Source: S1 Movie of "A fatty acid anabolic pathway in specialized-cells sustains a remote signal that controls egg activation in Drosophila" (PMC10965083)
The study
The authors use RNAi to knock down fatty acid synthesis enzymes in the oenocytes (lipid-metabolising cells under the abdominal cuticle) of Drosophila melanogaster females, and test what this does to female reproduction, including mating, egg laying, stored sperm and eggs.

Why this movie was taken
It is the control for a comparison of sperm movement in females with and without the knockdown. The female carries the promE-gal4 oenocyte driver and no RNAi. She was mated with a male whose sperm nuclei are labelled with ProtB-DsRed (presumably the orange signal), so the label shows sperm nuclei, not tails. Her seminal receptacle, a sperm storage organ, was dissected and mounted in a buffered medium with trehalose. Single panel, fluorescence microscope. The methods give time lapses of 10 s with a frame every 0.15 s; the file has 77 frames, slightly more than that implies, so exact timing is unsure. No clock or scale bar is visible in the frames shown.

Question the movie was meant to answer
Do sperm stored in the seminal receptacle of a control female move, and if so how and how fast?

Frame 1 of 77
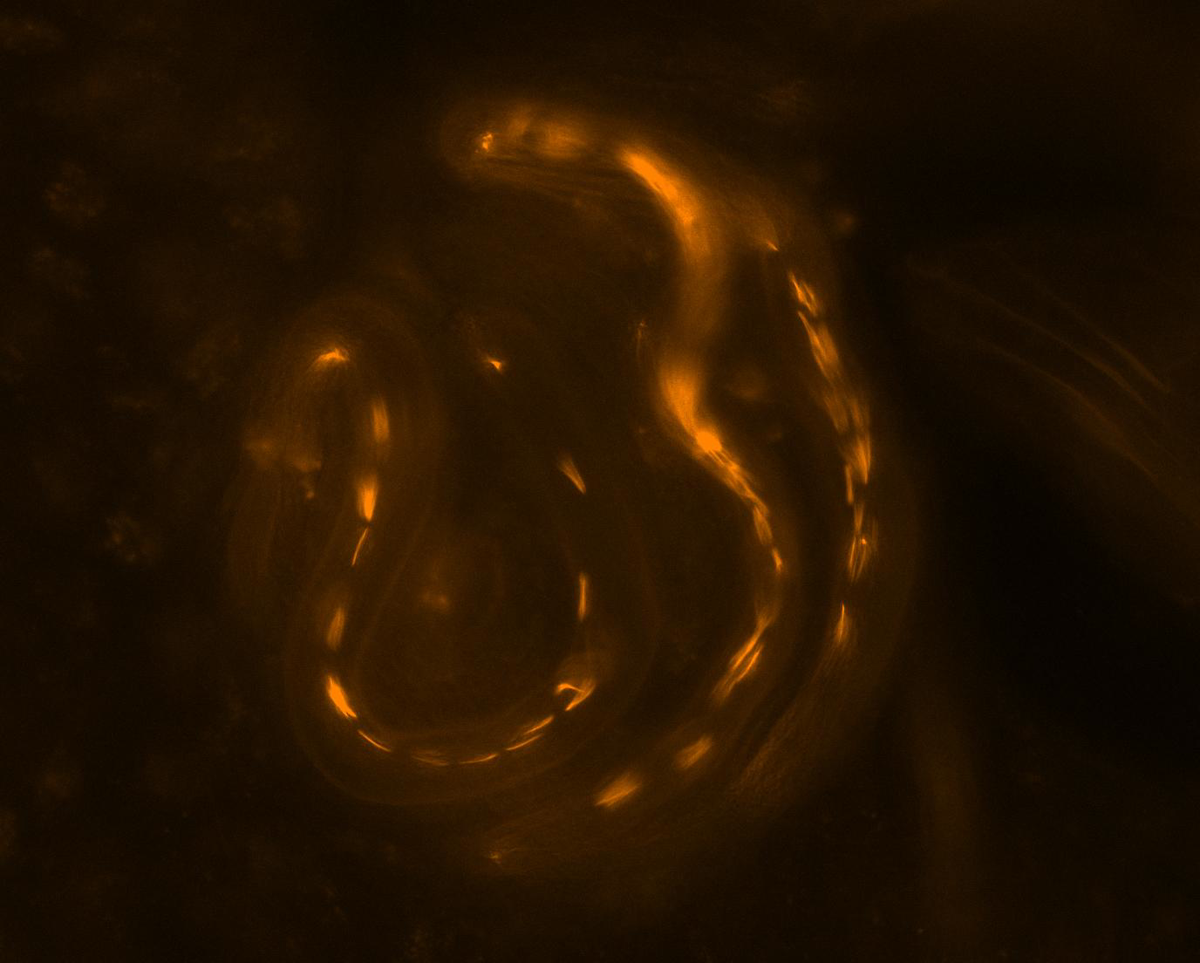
The seminal receptacle, a long, blind-ended, coiled tube opening off the uterus, is holding sperm from a mating for later use in fertilising eggs. ProtB-DsRed marks the protamine-packed chromatin, so each bright needle is one sperm head. The flagellum, known from other work to be nearly 2 mm long, carries no label, and a dark lumen may therefore still be full of tails. In *D. melanogaster*, stored sperm generally stay motile, driven by flagellar waves, while muscle around the receptacle can also shift its contents. This female carries the oenocyte driver without RNAi, so her sperm give the baseline for asking whether oenocyte lipid synthesis affects sperm movement in storage.

Stored sperm are present through several loops of the tube. In one loop the heads lie nearly end to end, aligned with the lumen, as expected if a narrow tube forces long cells to lie lengthwise. Elsewhere they overlap in bundles or merge into a dense mass, where defocus prevents counting. One head near a bend is hooked, perhaps turning or bent by its flagellum. A single frame cannot show motility: streaked heads could be moving or out of focus. Later frames must separate heads sliding past one another from the whole tube shifting.

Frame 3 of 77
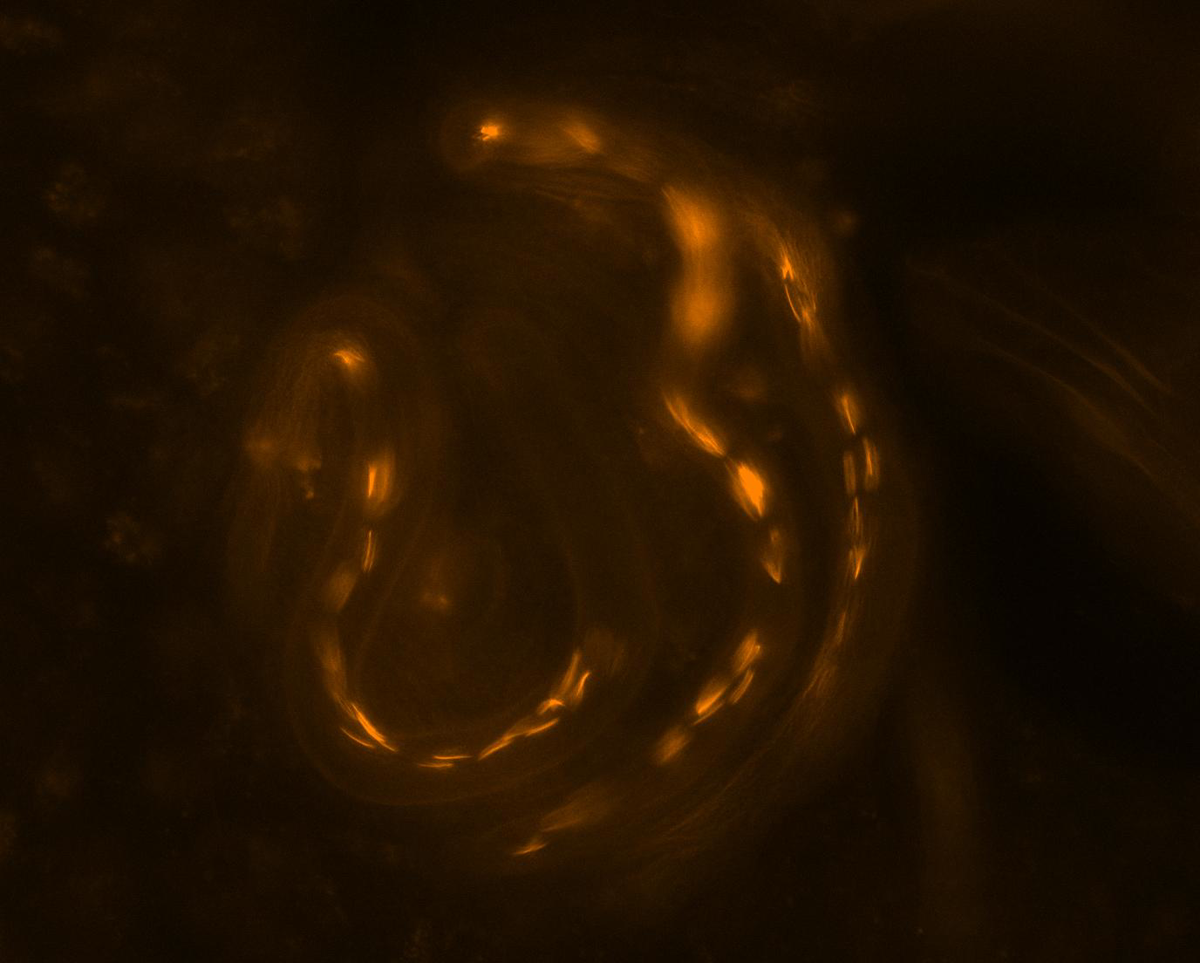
The stored sperm are moving along the receptacle, with their heads staying aligned to the lumen while the loops and surrounding tissue stay in place, so drift of the whole organ cannot explain it. In the densest loop, a clump of ProtB-DsRed heads slides toward the next bend and the mass behind it breaks up, leaving gaps where heads had been continuous.

In the inner U-shaped loop, heads in both arms appear to advance toward the shared bend. A one-way push by the receptacle muscle would not produce that convergence, so the sperm are probably swimming both ways, driven by unlabelled flagella. Local wall squeezing could still contribute.

Where individual heads can be matched, they cover very roughly half to one head length per frame, although matching is uncertain in crowded stretches. The hooked head seen earlier no longer stands out clearly, so whether it straightened is unknown. Two isolated heads farther up the right arm of the same loop also disappear, probably by leaving the focal plane.

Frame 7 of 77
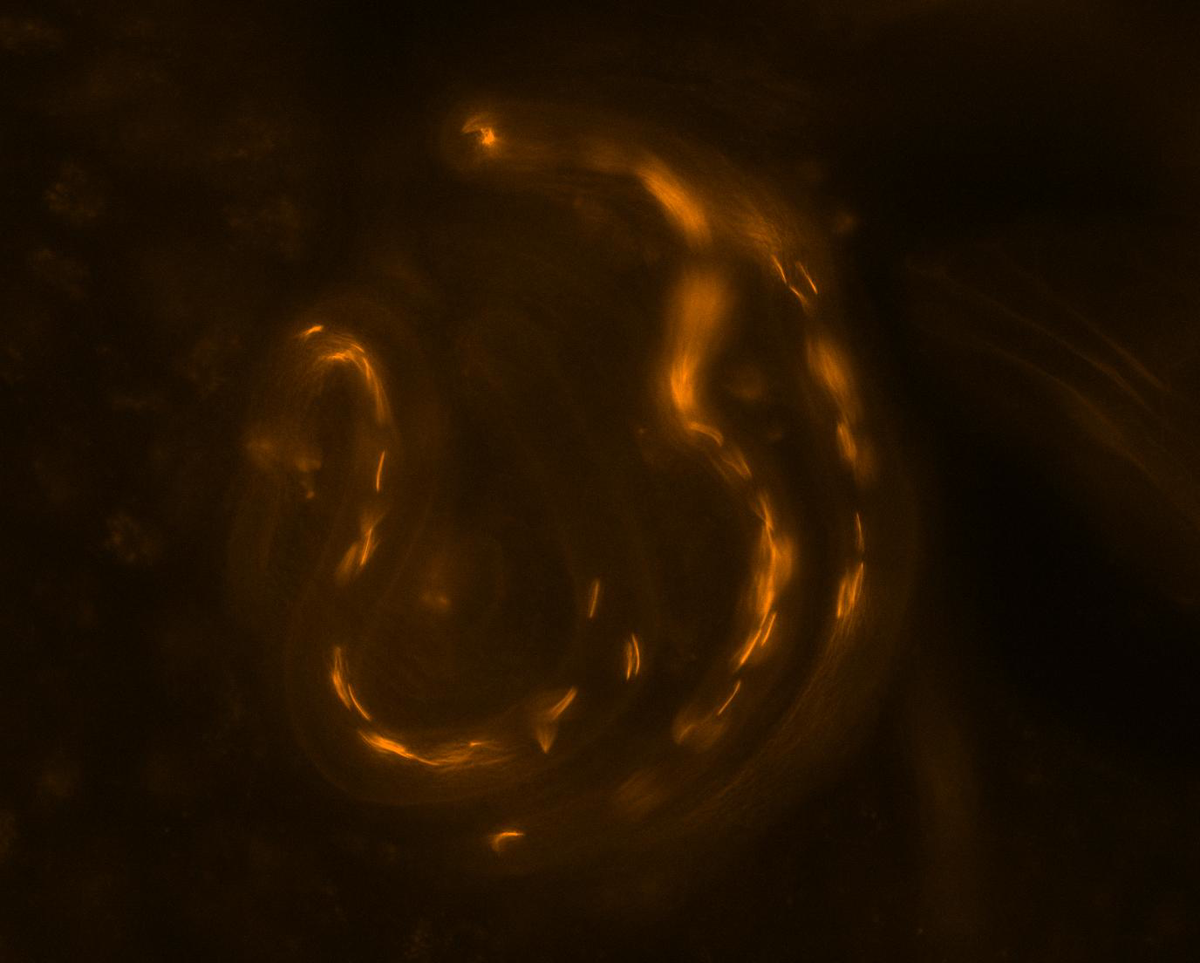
The sperm are travelling as trains, and some now bend sharply, probably to turn. In the middle and outer loops, bundles of heads advance steadily along the lumen between fixed walls, at about three-quarters of a head length per frame. At the nominal 0.15 s interval and a head length taken as 9 µm, that is very roughly 45 µm/s. The dense middle mass enters its bend as a gap opens behind it.

Farther along that loop, following heads close up while the leading position slowly recedes toward them and heads there hook, so sperm may be reversing or leaving focus. In the wider right arm of the inner loop, one head arches across the lumen, and a frame later the heads lie lengthwise again. Pull from the flagellum could bend a head this way; wall squeezing explains such local bending less well.

Heads still descend the left arm, but beside the arched head a straight one now moves up the right arm by more than a head length in a single frame. Sperm in that arm therefore do not all run down toward the shared bend.

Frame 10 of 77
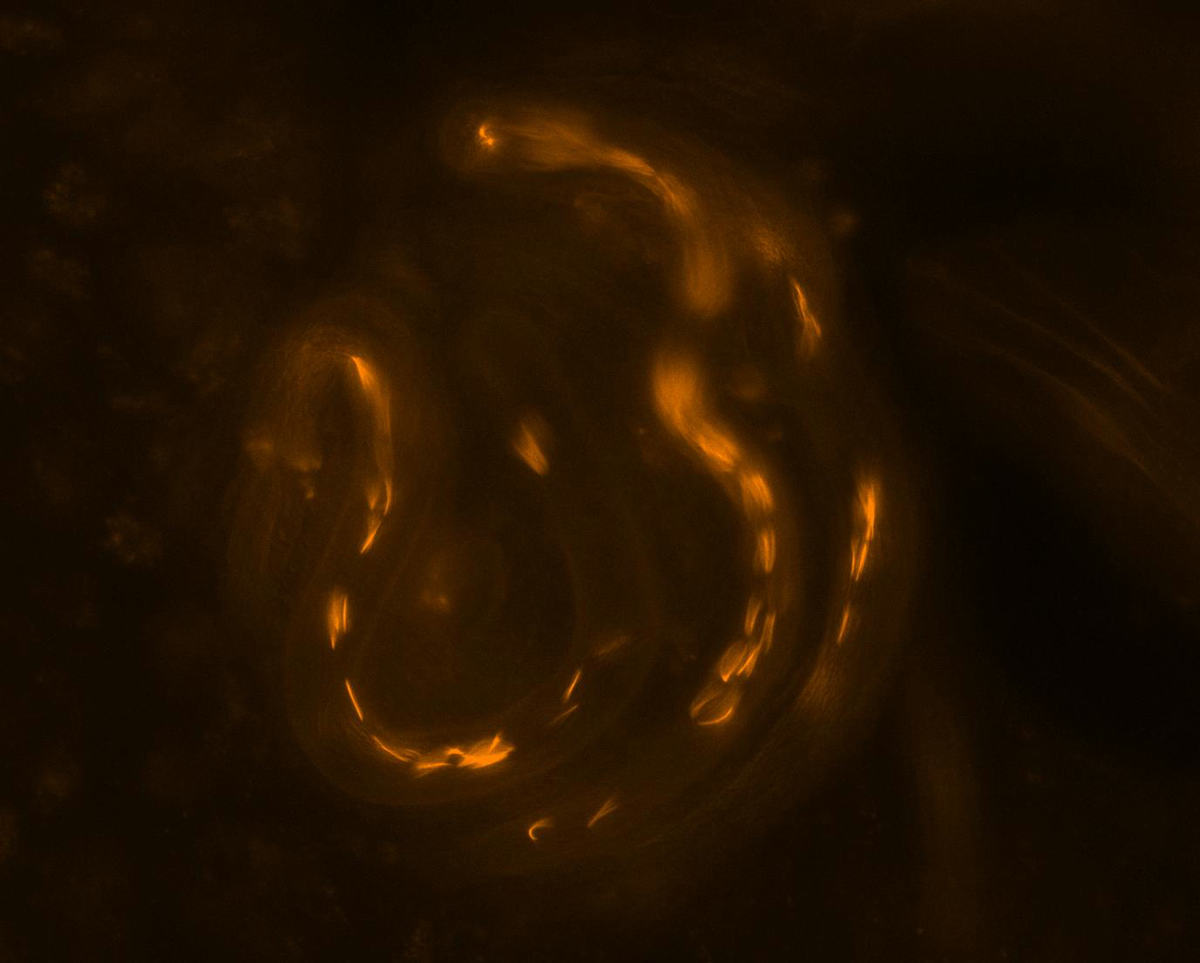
Individual sperm now move independently of their neighbours, which favours flagellar swimming over a simple push by the receptacle wall. Along the lowest stretch of tube, a straight head slides away from a hooked one at about a head length per frame, while the hooked one creeps at a quarter of that; wall squeezing should carry both together. Both travel back toward the middle loop, against its trains, so sperm here probably turn round. In the wider right arm of the inner loop, one head climbs at more than a head length per frame while another comes down from above, and they reach the same place in the last frame. Nearer the shared bend, one head swings across the lumen, probably turning, while another barely moves.

The trains nevertheless stay cohesive. In the middle loop, the gap between two dense bundles travels with them. At that loop's far end, followers pack behind heads curved into hairpins and the leading position keeps slipping back, making reversal more plausible, though a bend out of focus remains possible. Heads descending the left arm likewise crowd and cross at the bottom.

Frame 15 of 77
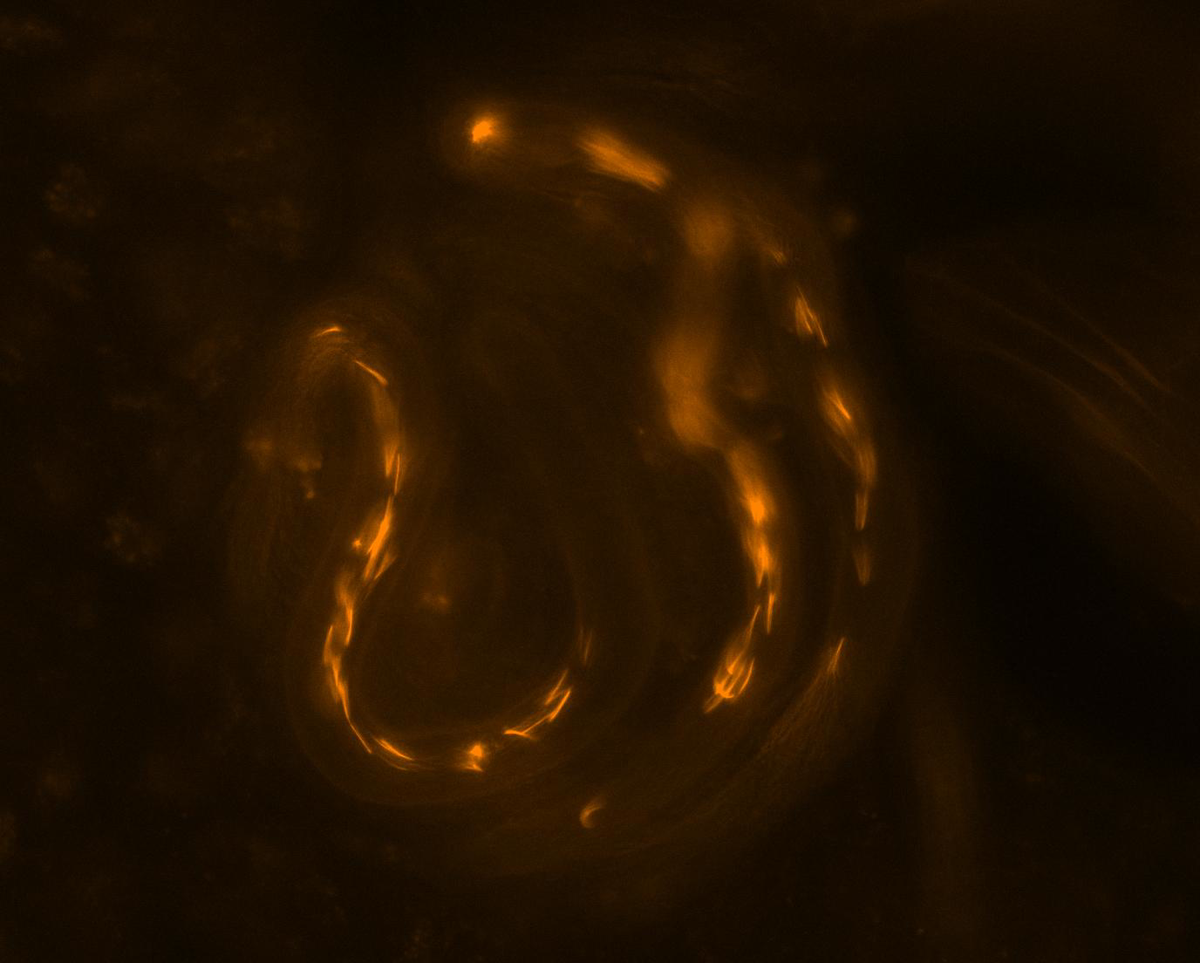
Two sperm in the right arm of the inner loop have just met and separated, which bulk flow or one wall squeeze cannot do to neighbours. The head that was climbing continues toward the top, while the one coming down runs on to the base at more than a head length per frame; rebounding is less likely because each keeps a steady speed. Traffic in this arm is therefore two-way, and other heads leave the base upward to meet the descending group.

Elsewhere the trains loosen and refill gaps, as expected when cells swim at different speeds within a shared tube. In the left arm, heads round the upper bend and close earlier gaps into a nearly unbroken stream. Near the base of the U a bright knot of crossed heads nearly holds its place while neighbours shift, probably stalled or turning. The hooked head in the lowest stretch keeps its curve and still creeps back about a quarter of its length per frame, so a bent head can persist for a second or more.

At the middle loop's far end, followers keep arriving but the hairpin front slips slowly back and the cluster does not obviously grow. Sperm probably turn back or leave focus there.

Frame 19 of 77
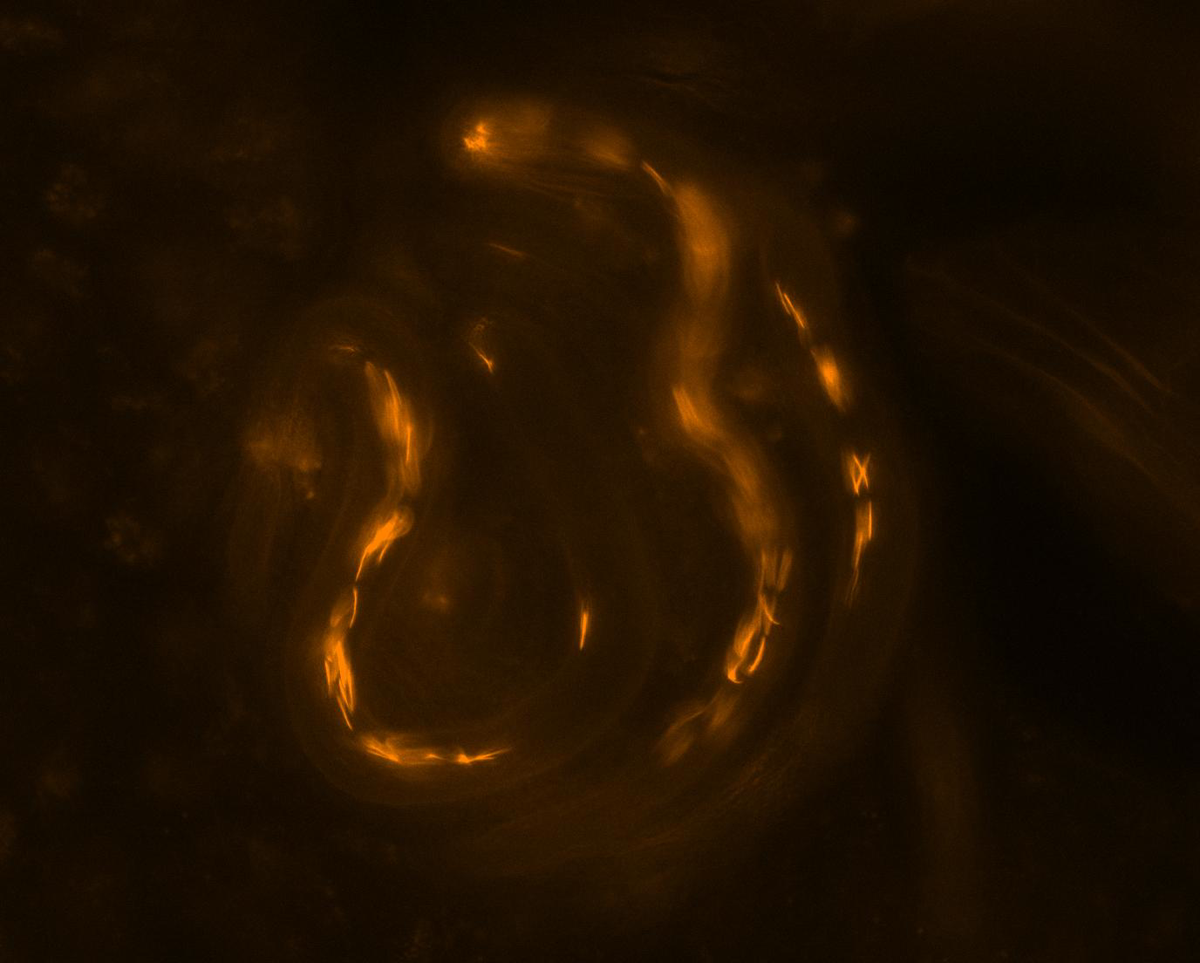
Sperm again separate in opposite directions within one arm of the inner loop, supporting individual flagellar swimming. In the right arm, a cluster of heads runs down toward the shared bend while a lone head travels up the same stretch, covering roughly half to three-quarters of a head length per frame. At the base, the crossed knot loosens and its heads lie lengthwise, meeting those still coming down the left arm, which a fresh bundle enters around the upper bend.

At the middle loop's far end, a head curls into an almost closed loop, and the hairpin cluster then sits about half a head length farther back. A small group escapes ahead of it and moves on toward the lower bend at about half a head length per frame, blurring as it leaves focus. The hairpin front is therefore not an end wall: some sperm pass it while others fold and pile up there, possibly turning. No single sperm can yet be followed through a full turn. The slow hooked head in the lowest stretch also fades out of focus.

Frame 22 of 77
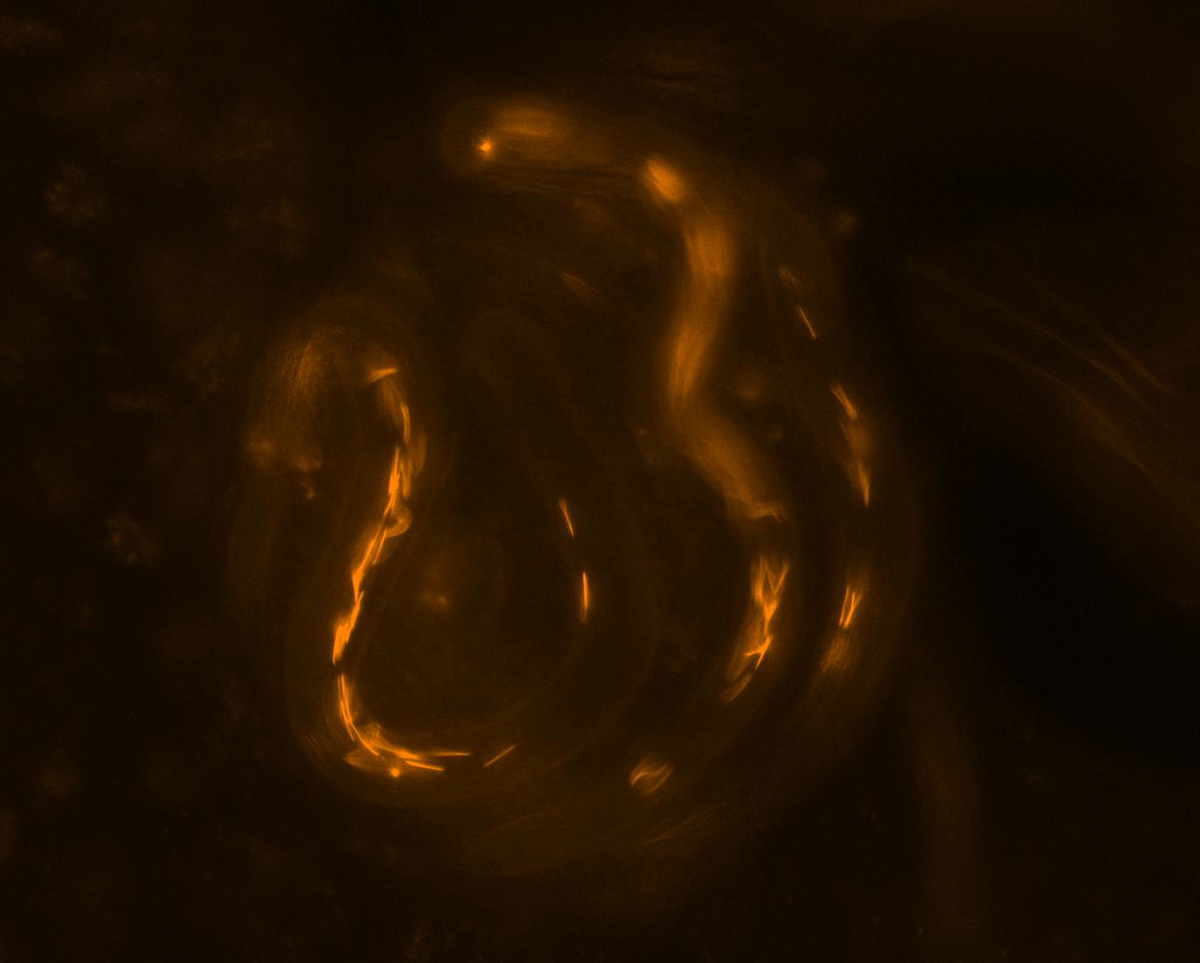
Sperm are passing through the same arm of the inner loop in opposite directions and at very different speeds, so flow or wall squeezing alone is a poor explanation. In the right arm, a head entering from above covers about 1.3 head lengths per frame, very roughly 80 µm/s at the nominal interval, while the lone head facing it creeps upward at about a quarter of a length per frame. If this is the upward-moving head from earlier, it has slowed. They are closing on each other but have not met.

At the kink in the left arm, a curled head stays put as neighbours stream past, so it is probably stalled without blocking the lumen.

In the middle loop, heads swing crosswise and the hairpin cluster loosens into mostly lengthwise heads. Beyond it, a small bent group continues around the lower bend and sharpens into focus. That shows the region is not a fixed turning point: some sperm pass on, while others may reverse. Outer-loop trains keep advancing, with their gap intact.

